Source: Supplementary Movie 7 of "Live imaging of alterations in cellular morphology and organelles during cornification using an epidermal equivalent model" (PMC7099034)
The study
The authors grow a living, layered epidermis from normal human keratinocytes and film it in 3D with a two-photon microscope, to learn what happens, and when, as granular cells turn into corneocytes (cornification).

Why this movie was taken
It follows mitochondria and autophagosomes in granular cells. Blue is Hoechst 33258 (nuclei), green is CYTO-ID (autophagosomes), red is MitoTracker Red (MTR, mitochondria); yellow or orange is green and red overlapping. MTR accumulates in polarized mitochondria but can bind proteins there, so it tends to be retained even if membrane potential falls. No dye for cell shape was used. No knockdown or drug is mentioned. Upper right: view in the plane of the tissue; lower right: side view, apparently of the same region; left: enlargement of the white rectangle. One frame every 2 min; the printed clock runs from 0 to 200 min. The length of the scale bar is not stated.

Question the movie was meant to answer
How do the mitochondrial and autophagosome signals behave over time in a granular cell, where do they overlap, and how does any change relate in time to changes in the cell or nucleus?

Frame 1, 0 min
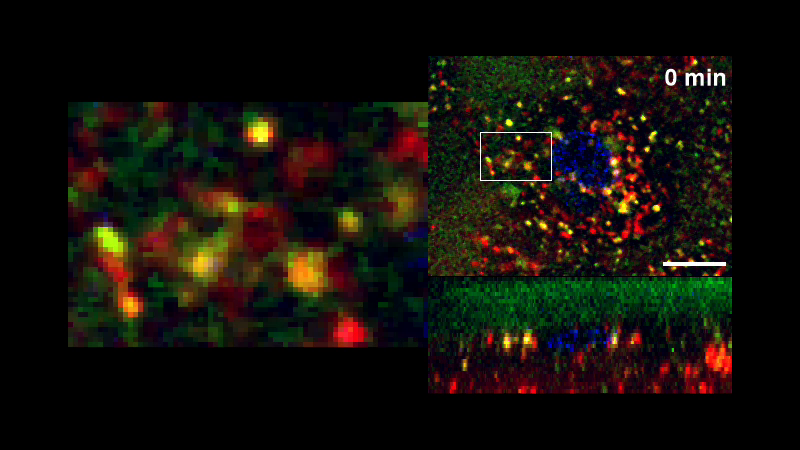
The cell at the centre is a granular keratinocyte lying just beneath the cornified layer, close to the step at which it will dismantle its nucleus and organelles and become a dead, protein-filled corneocyte. In epidermis generally, keratinocytes rise through the layers on mitochondrial respiration, then clear their organelles late and quickly. Autophagy is one candidate route: a membrane wraps a mitochondrion and delivers it to lysosomes (mitophagy). The movie tests whether that capture precedes nuclear loss.

At 0 min the cell has not cornified. Its nucleus still holds Hoechst-stained DNA and is flattened in the side view, as expected of an upper-layer cell. Its mitochondria are separate dots and short rods rather than a network, crowded around the nucleus, especially on one flank. Many already coincide with CYTO-ID, whereas deeper cells in the side view show mostly MitoTracker alone, so autophagic engagement has probably begun with differentiation. In the enlargement, overlapping bodies sit beside MitoTracker-only ones, and one elongated structure carries CYTO-ID strongly at one end and weakly at the other around a MitoTracker-rich middle, perhaps partial engulfment or merely neighbouring organelles in a row, which this resolution cannot separate. Retained MitoTracker shows mitochondrial material, not necessarily working mitochondria. The diffuse CYTO-ID haze above is probably nonspecific staining or autofluorescence of cornified layers, not autophagosomes.

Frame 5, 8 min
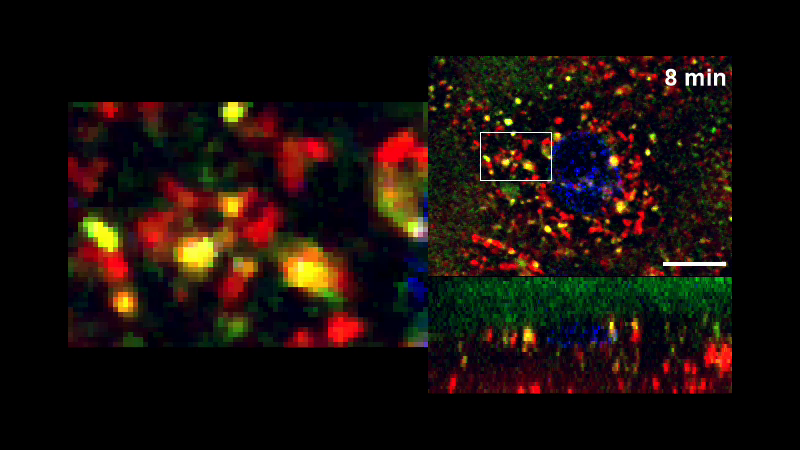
The granular cell is holding its state: over these 8 min it keeps its Hoechst-stained nucleus and a mixed population of mitochondria, some overlapping CYTO-ID and some not. The larger overlapping bodies beside the nucleus persist almost in place. The elongated structure keeps CYTO-ID at both ends and a MitoTracker-rich middle, so it is more likely several organelles in a row than one mitochondrion being engulfed from one side. Such stability argues against a brief random crossing, but still fits either a slow capture or organelles in stable contact. Next to the nucleus, a MitoTracker-rich cap now curves against a CYTO-ID-containing body; this could be contact or early enclosure. A small overlapping body fades within 4 min, but it may simply have left the focal plane.

The mitochondria look brighter and sharper and the nucleus broader, probably because the optical section shifted: brightness rises and falls between time points, and the nucleus stays flat in side view.

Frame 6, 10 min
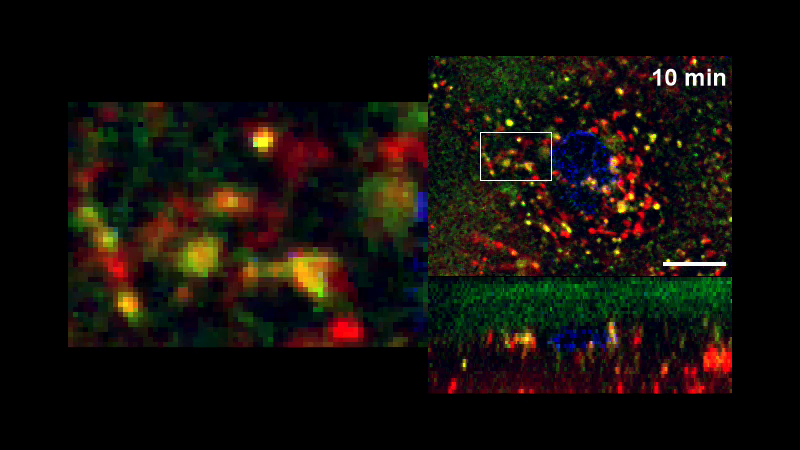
The granular cell is still uncornified, with Hoechst-stained DNA in its flat nucleus. MitoTracker-only mitochondria on the enlarged flank have dimmed in 2 min, but those on the opposite flank stay bright and the haze from the cornified layers has risen beside the dimmed ones. A slight tilt or depth shift of the section therefore explains this better than mitochondrial loss.

Next to the nucleus, the MitoTracker cap no longer curves around the CYTO-ID body, which is now rounder and more diffuse; this weakens early enclosure and favours two neighbouring organelles. A faint strand carrying both dyes now links the largest overlapping body to a smaller one, perhaps through contact or the start of fusion, or by blur. One compact overlapping body has probably moved inward, though another entering focus would look the same.

In the row of organelles, CYTO-ID still marks both ends around a middle that is now almost purely MitoTracker, which keeps neighbouring organelles the better reading.

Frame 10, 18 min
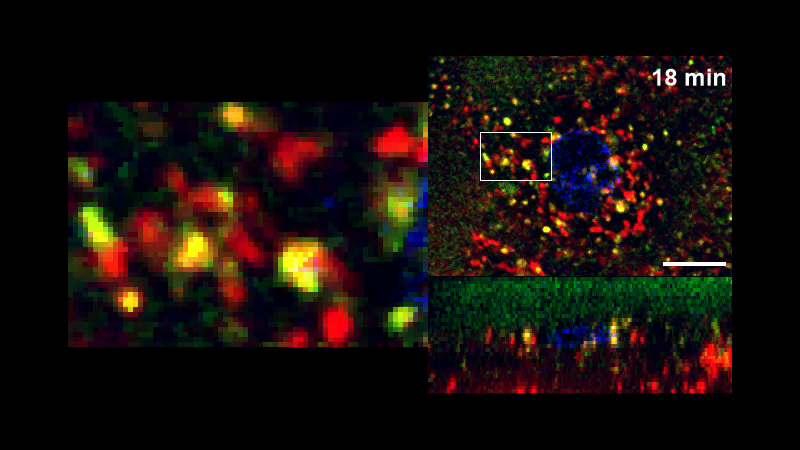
The granular cell is still maintaining its organelles: the nucleus keeps its Hoechst-stained DNA and flat profile, and MitoTracker-only mitochondria on the enlarged flank are bright again, confirming that their dimming at 10 min was not loss. The two largest overlapping bodies stay almost in place through all 8 min. They are probably settled autophagic compartments holding mitochondrial material, or stable contacts, with no sign of the MitoTracker signal being cleared.

The strand joining the largest body to its neighbour was gone by 12 min, so fusion is now unlikely. In the row of organelles, a CYTO-ID-rich rod lies end to end with a MitoTracker-rich body without spreading over it, which favours neighbours over advancing engulfment. A compact overlapping body drifts slowly away from the cluster, so the inward movement suggested earlier was not sustained. A CYTO-ID-rich body with little MitoTracker appears beside the nucleus by 16 min, either newly formed, transported there or entering focus.

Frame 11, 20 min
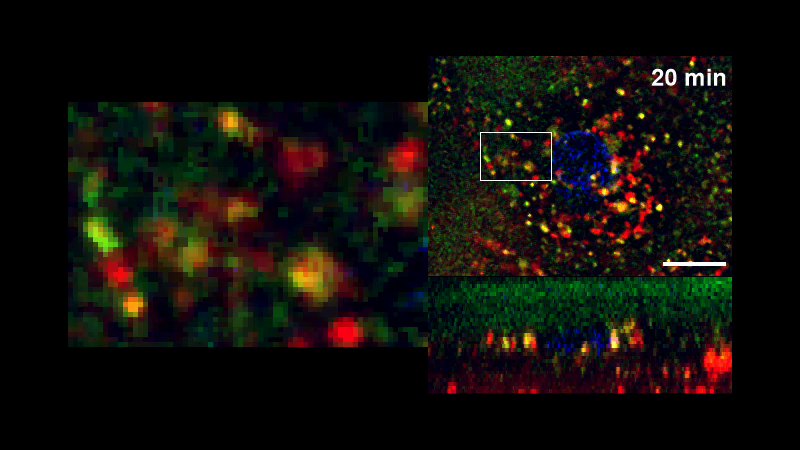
The granular cell is most likely still holding steady, with no sign of mitochondrial clearance or nuclear breakdown. Both MitoTracker and CYTO-ID weaken across the enlarged flank within 2 min, but the side view still shows bright overlapping bodies on that side of the flat, Hoechst-stained nucleus, and mitochondria on the opposite flank stay bright. As at 10 min, the cornified-layer haze rises where the organelles dim, so a tilted or shifted section explains this better than degradation. The largest overlapping body dims without dispersing.

In the row of organelles, the MitoTracker-rich body has moved slightly away from the CYTO-ID-rich rod and closer to the compact overlapping body at the other end. That modest separation further favours independent neighbours over a mitochondrion being engulfed by the rod. The CYTO-ID-rich body beside the nucleus is no longer visible in the enlargement; it has probably left the focal plane, so its earlier appearance cannot be taken as new autophagosome formation.

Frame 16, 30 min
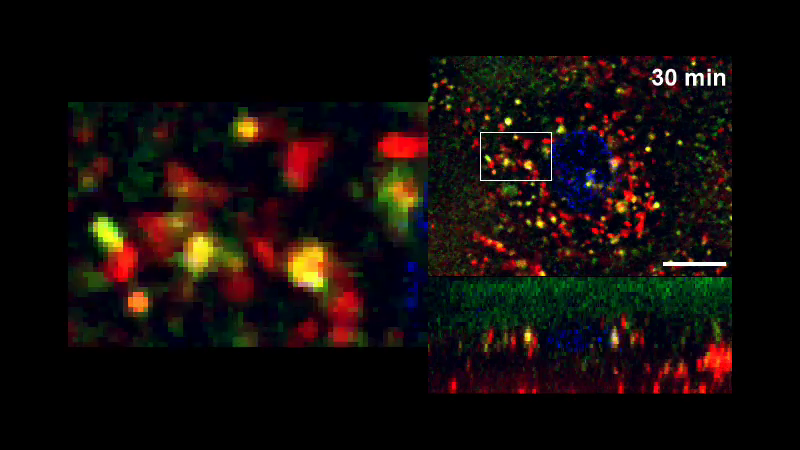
The granular cell has still not begun visible dismantling: its flat nucleus keeps Hoechst-stained DNA, and its mitochondria and overlapping bodies survive these 10 min. MitoTracker-only mitochondria on the enlarged flank stay dim until 26 min, then brighten together with the overlapping bodies as the nearby haze recedes. That joint recovery supports a shifted section over degradation at 20 min, so the partial dimming on the opposite flank now needs the same caution.

The largest overlapping body stays put and keeps both dyes. A MitoTracker-only mitochondrion now lies against it, probably just in contact. In the row, the MitoTracker-rich body abuts the CYTO-ID-rich rod again and leaves a gap from the compact body. This reversal fits neighbouring organelles jostling.

Beside the nucleus, CYTO-ID surrounds a MitoTracker-containing core at 28 min, but the core looks off-centre at 30 min. This is a mitophagy candidate, though stacked organelles could look alike. The body was faintly present at 20 min, so it is probably not new.

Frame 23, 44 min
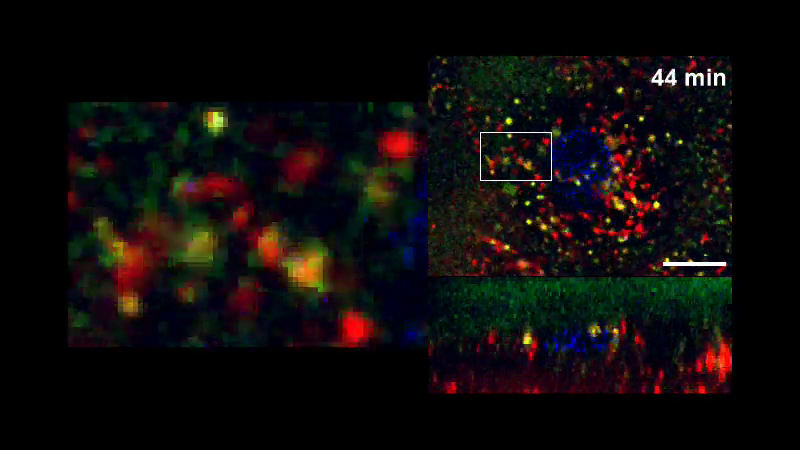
The granular cell still shows no sign of dismantling: its nucleus stays flat and Hoechst-stained, and MitoTracker-bearing mitochondria persist around it. Within this steady state, the organelles move independently. A compact body carrying both dyes travels up to a MitoTracker-only mitochondrion by 32 min, lies against it at 34 min, then withdraws and is well clear by 40 min. The largest overlapping body hardly moves, so tissue drift does not explain this. The mitochondrion gains no lasting CYTO-ID coat, which suggests a passing contact rather than capture.

Another mitochondrion near the cluster changes from a compact body to a rod and then an apparent arc, through bending, rearrangement or changing overlap with neighbours.

The mitophagy candidate beside the nucleus is weakened: its CYTO-ID never settles into a closed ring and is patchy by 44 min. The second-largest body looks CYTO-ID-dominated now, but it did at 32 min too and recovered by 36 min, so MitoTracker clearance cannot be inferred.

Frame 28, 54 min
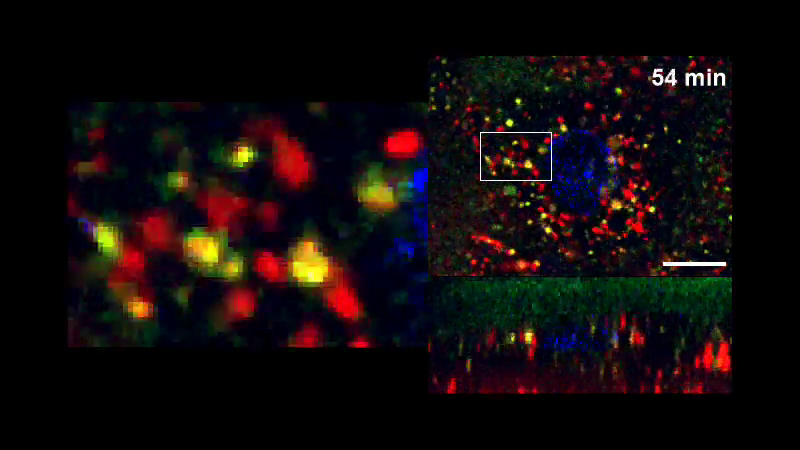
The granular cell is still in its pre-cornification state, with Hoechst-stained DNA in a flat nucleus and mitochondria on both flanks. Within it, organelles keep touching and parting. The largest overlapping body keeps roughly its place while a strand of MitoTracker and CYTO-ID reaches it at 46 min, then resolves into a mitochondrion and a small CYTO-ID-rich body in between. By 52 min that small body is no longer distinct and the mitochondrion abuts the large one; at 54 min the mitochondrion stands slightly apart, still MitoTracker-only. The small body may have fused with the large one, but leaving focus or overlapping it would look the same. A second mitochondrion now touches the large body's other side.

The compact body returns to the mitochondrion it visited earlier, nearly touches it by 50 min, then backs off slightly, again leaving no CYTO-ID coat. The second-largest body shows MitoTracker clearly again, confirming that its CYTO-ID dominance at 44 min was not clearance.

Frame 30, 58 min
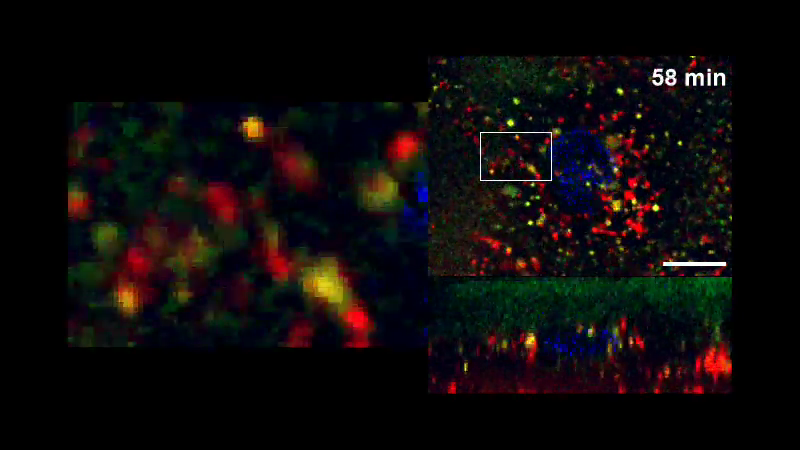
The granular cell remains uncornified, with Hoechst-stained DNA in its flat nucleus and bright mitochondria on the opposite flank, but its autophagic bodies are not fixed in place. The largest overlapping body moves steadily over 4 min together with the mitochondrion on its nuclear side. The body beside the nucleus barely shifts, so this is probably real movement of a pair, tethered or carried in the same cytoplasm. The mitochondrion on the pair's other side is left behind, suggesting looser contact; it now has a dual-labelled patch at its far end, either a neighbour or a local CYTO-ID contact.

The second-largest body dims to a patchy streak by 56 min and is diffuse by 58 min. Both dyes fall together, nearby mitochondria fade and the haze rises, again favouring a section shift. A bright body at about its position in the side view also fades, so dispersal stays possible, though sideways movement out of that slice would look the same.

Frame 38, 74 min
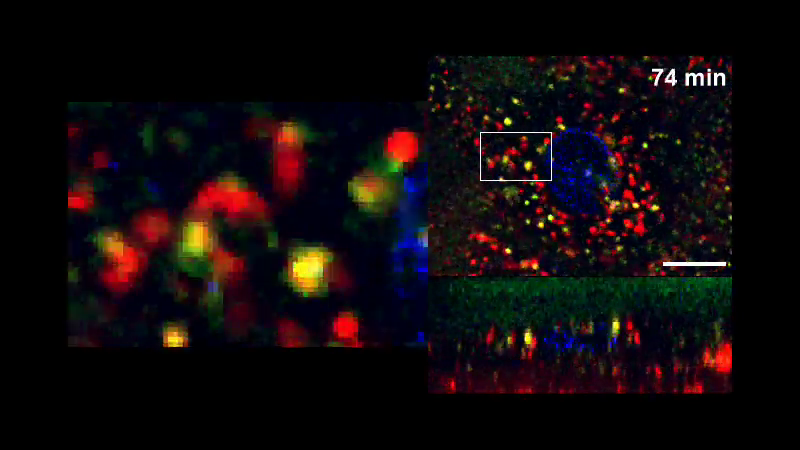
The granular cell still shows no dismantling, and it settles the question left at 58 min: the second-largest autophagic body did not disperse. It stays dim and diffuse until 64 min, is compact again by 68 min and carries both dyes strongly at 74 min, as neighbouring mitochondria brighten too, so a section shift explains its fading. The same shift probably makes the flat nucleus look fuller.

Mitochondria keep bending and changing partners. One beside this body goes from rod to arc, to a branched shape touching it at 72 min, then to an arch with a CYTO-ID patch at its crest. Bending, overlap or brief fusion could produce these shapes, but it is not being enclosed.

The largest body rounds up in this view and parts from the mitochondrion that had moved with it, so a lasting tether is unlikely. The travelling compact body ends lined up against its familiar mitochondrion, which still lacks a CYTO-ID coat along its length. These contacts recur without visible clearance.

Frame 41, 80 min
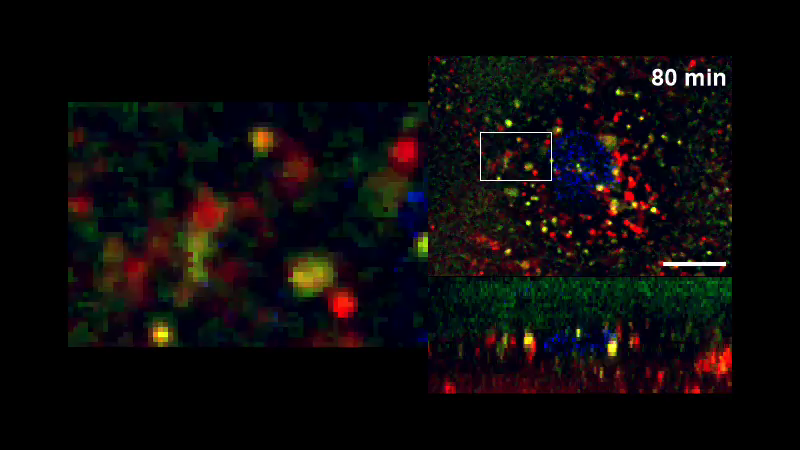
The granular cell remains uncornified, with Hoechst-stained DNA in its flat nucleus and bright mitochondria on the opposite flank, while its organelles keep rearranging. The arched mitochondrion is uneven by 76 min and two separate MitoTracker pieces by 78 min, with a faint dual-labelled patch near the gap. This could be fission, but two neighbouring mitochondria parting would look the same, so the arch may never have been one organelle. Neither piece gains a CYTO-ID coat.

A MitoTracker-only mitochondrion moves up to the largest autophagic body by 78 min and still abuts it at 80 min, with no sign of being absorbed. The travelling compact body again separates from its familiar mitochondrion.

Only in the last 2 min do both dyes fade across the enlarged flank, with the second-largest body becoming a weak streak. The haze rises and dual-labelled bodies appear over the nucleus, so the section has probably shifted toward the surface; clearance cannot be inferred.

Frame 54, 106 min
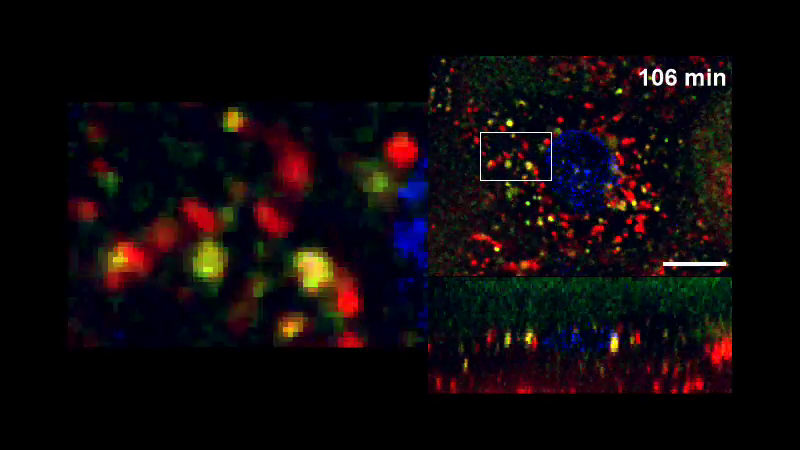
The granular cell still has not begun dismantling: 26 min on, its nucleus remains flat and Hoechst-stained, and mitochondria on the enlarged flank are brighter than at 80 min. The second-largest autophagic body, a diffuse streak until about 90 min, is compact by 98 min and round with strong dual label at 106 min. Since flank mitochondria brighten as the nearby haze recedes, the 80 min fading was again a section shift, not clearance.

The largest body now keeps company with one MitoTracker-rich mitochondrion for most of the interval, from 84 min onward. The mitochondrion lies along its edge at 106 min, bright and without a CYTO-ID coat, so this is probably longer contact rather than engulfment. The travelling compact body also spends most of the interval at its familiar mitochondrion: it overlaps it at 84 min, moves off at 86 min, sits on or near its tip from 88 to 96 min, and after another gap at 98 min returns from 100 to 104 min before parting again. The mitochondrion stays uncoated after this much longer contact.

Farther from the nucleus, another mitochondrion carries a bright dual-labelled patch at 106 min; a small body beside it at 98 min may simply have moved over it.

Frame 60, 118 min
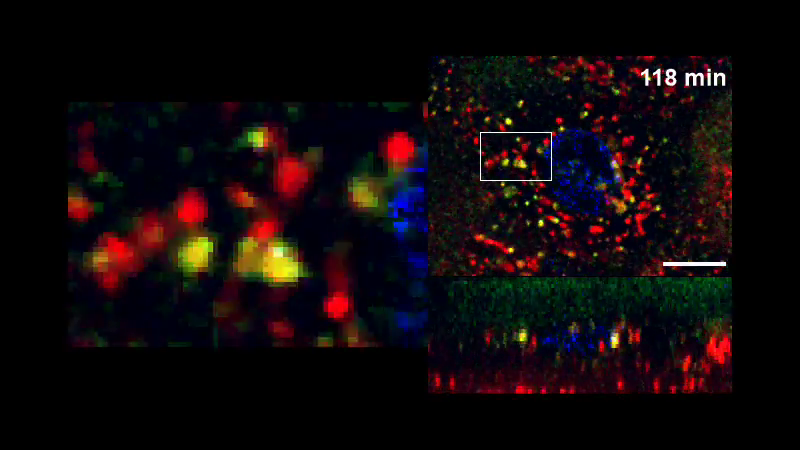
The granular cell has still not entered cornification: its nucleus keeps Hoechst-stained DNA and a flat profile, while organelles beside it keep changing contacts. The largest autophagic body parts from the mitochondrion that had kept close to it since 84 min. The two still nearly touch at 116 min; by 118 min the body, not the mitochondrion, has shifted away from the nucleus and opened a clear gap, and the side view shows the same displacement. The mitochondrion stays in place, strongly MitoTracker-positive and without a CYTO-ID coat, further evidence against engulfment.

On its other side, the largest body abruptly gains a dual-labelled lobe at 118 min, with a MitoTracker-only mitochondrion pressed against both. A smaller body may have docked, perhaps the CYTO-ID patch seen at that mitochondrion's tip at 114 min; fusion, budding or entry into focus remain possible.

That mitochondrion was a single rod until 112 min, but two pieces are visible from 114 min, making it a fission candidate, unless a neighbour entered the section. Both dyes fade at 112 and 116 min and recover 2 min later, so this is focus fluctuation, not clearance.

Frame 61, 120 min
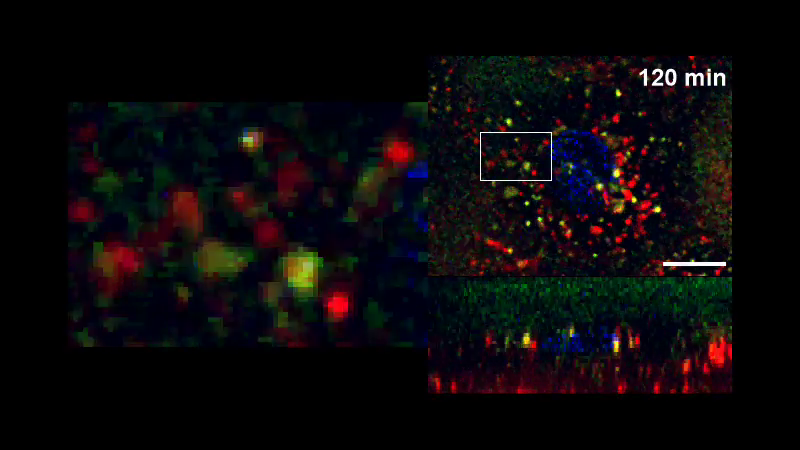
The granular cell is still uncornified, with a flat, Hoechst-stained nucleus, but its largest autophagic body makes a quick move back toward that nucleus, to about where it lay at 116 min. The side view shows the same return, so a change of section alone is unlikely to explain it. Neighbouring mitochondria hardly move, so this short out-and-back trip is probably the body's own, perhaps by motor transport. It nearly regains contact with the mitochondrion it had just left, which stays bright without a CYTO-ID coat.

The lobe seen at 118 min is not visible on the body in this section, so it has detached or lies out of focus. The second-largest body now lies closer, dimmer and elongated, with a CYTO-ID-rich end facing the largest one. It may have moved and overlapped the former lobe.

The two mitochondrial pieces remain separate, consistent with fission or neighbouring organelles. Several mitochondria dim here while dual-labelled bodies appear over the nucleus, which again favours a section shift over clearance.

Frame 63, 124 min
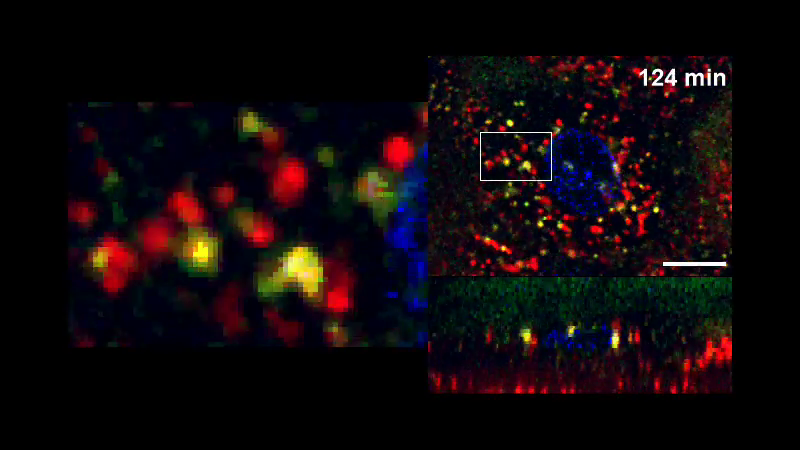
The granular cell still keeps its flat, Hoechst-stained nucleus, and mitochondria on the enlarged flank brighten strongly by 124 min, confirming that their dimming at 120 min was not clearance. The second-largest autophagic body is compact again with both dyes, so its stretched form was probably blur as much as movement.

The largest body stays near the place it returned to and again shows a side lobe at 122 min, so contact with a smaller body probably recurs or persisted out of focus. The lobe carries both dyes at 122 min but is CYTO-ID-rich at 124 min. A smaller autophagic body turning or being replaced by another, or a changed section, could explain this as well as MitoTracker loss. On its nuclear side, the body now abuts the mitochondrion it left at 118 min, which still lacks a coat.

One piece of the fission candidate now has a CYTO-ID-rich patch at the end facing the other piece. This could be local autophagic contact or a neighbour in focus, but the piece is not enclosed.

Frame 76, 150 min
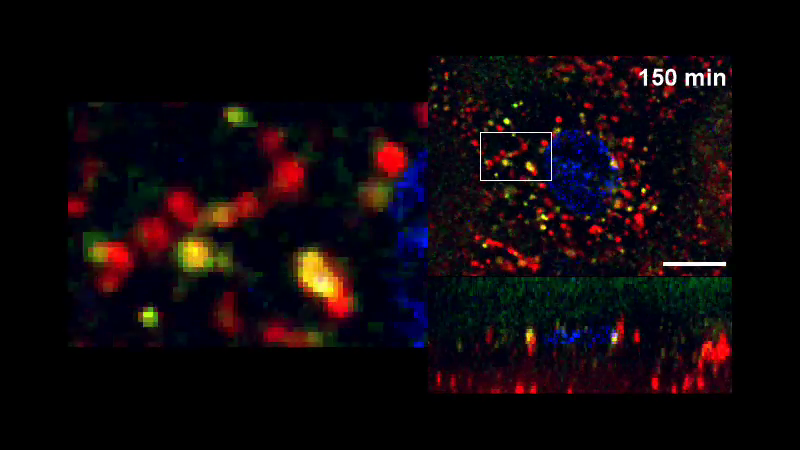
The granular cell still has not begun cornification: over these 26 min its nucleus stays flat and Hoechst-stained, and MitoTracker-positive mitochondria persist on both flanks. The largest autophagic body keeps its mitochondrion on the nuclear side in near-constant contact. CYTO-ID briefly looks ring-like within the body at 136 min, but this does not last and the mitochondrion stays uncoated, so the contact is long without visible capture.

The body's side lobe is gone at 128 min, when a small CYTO-ID-rich body lies in the gap beside it, but the body broadens on that side again at 130 min. Similar faint bodies later appear near the second-largest body, near the largest, then by the second again. One small autophagosome may be shuttling between them and docking briefly, or several may pass through focus.

The fission candidate weakens: its pieces look like one rod by 136–142 min, through refusion or overlap. Its far end becomes dual-labelled by 150 min, perhaps local autophagic contact, since CYTO-ID patches here have come and gone before.

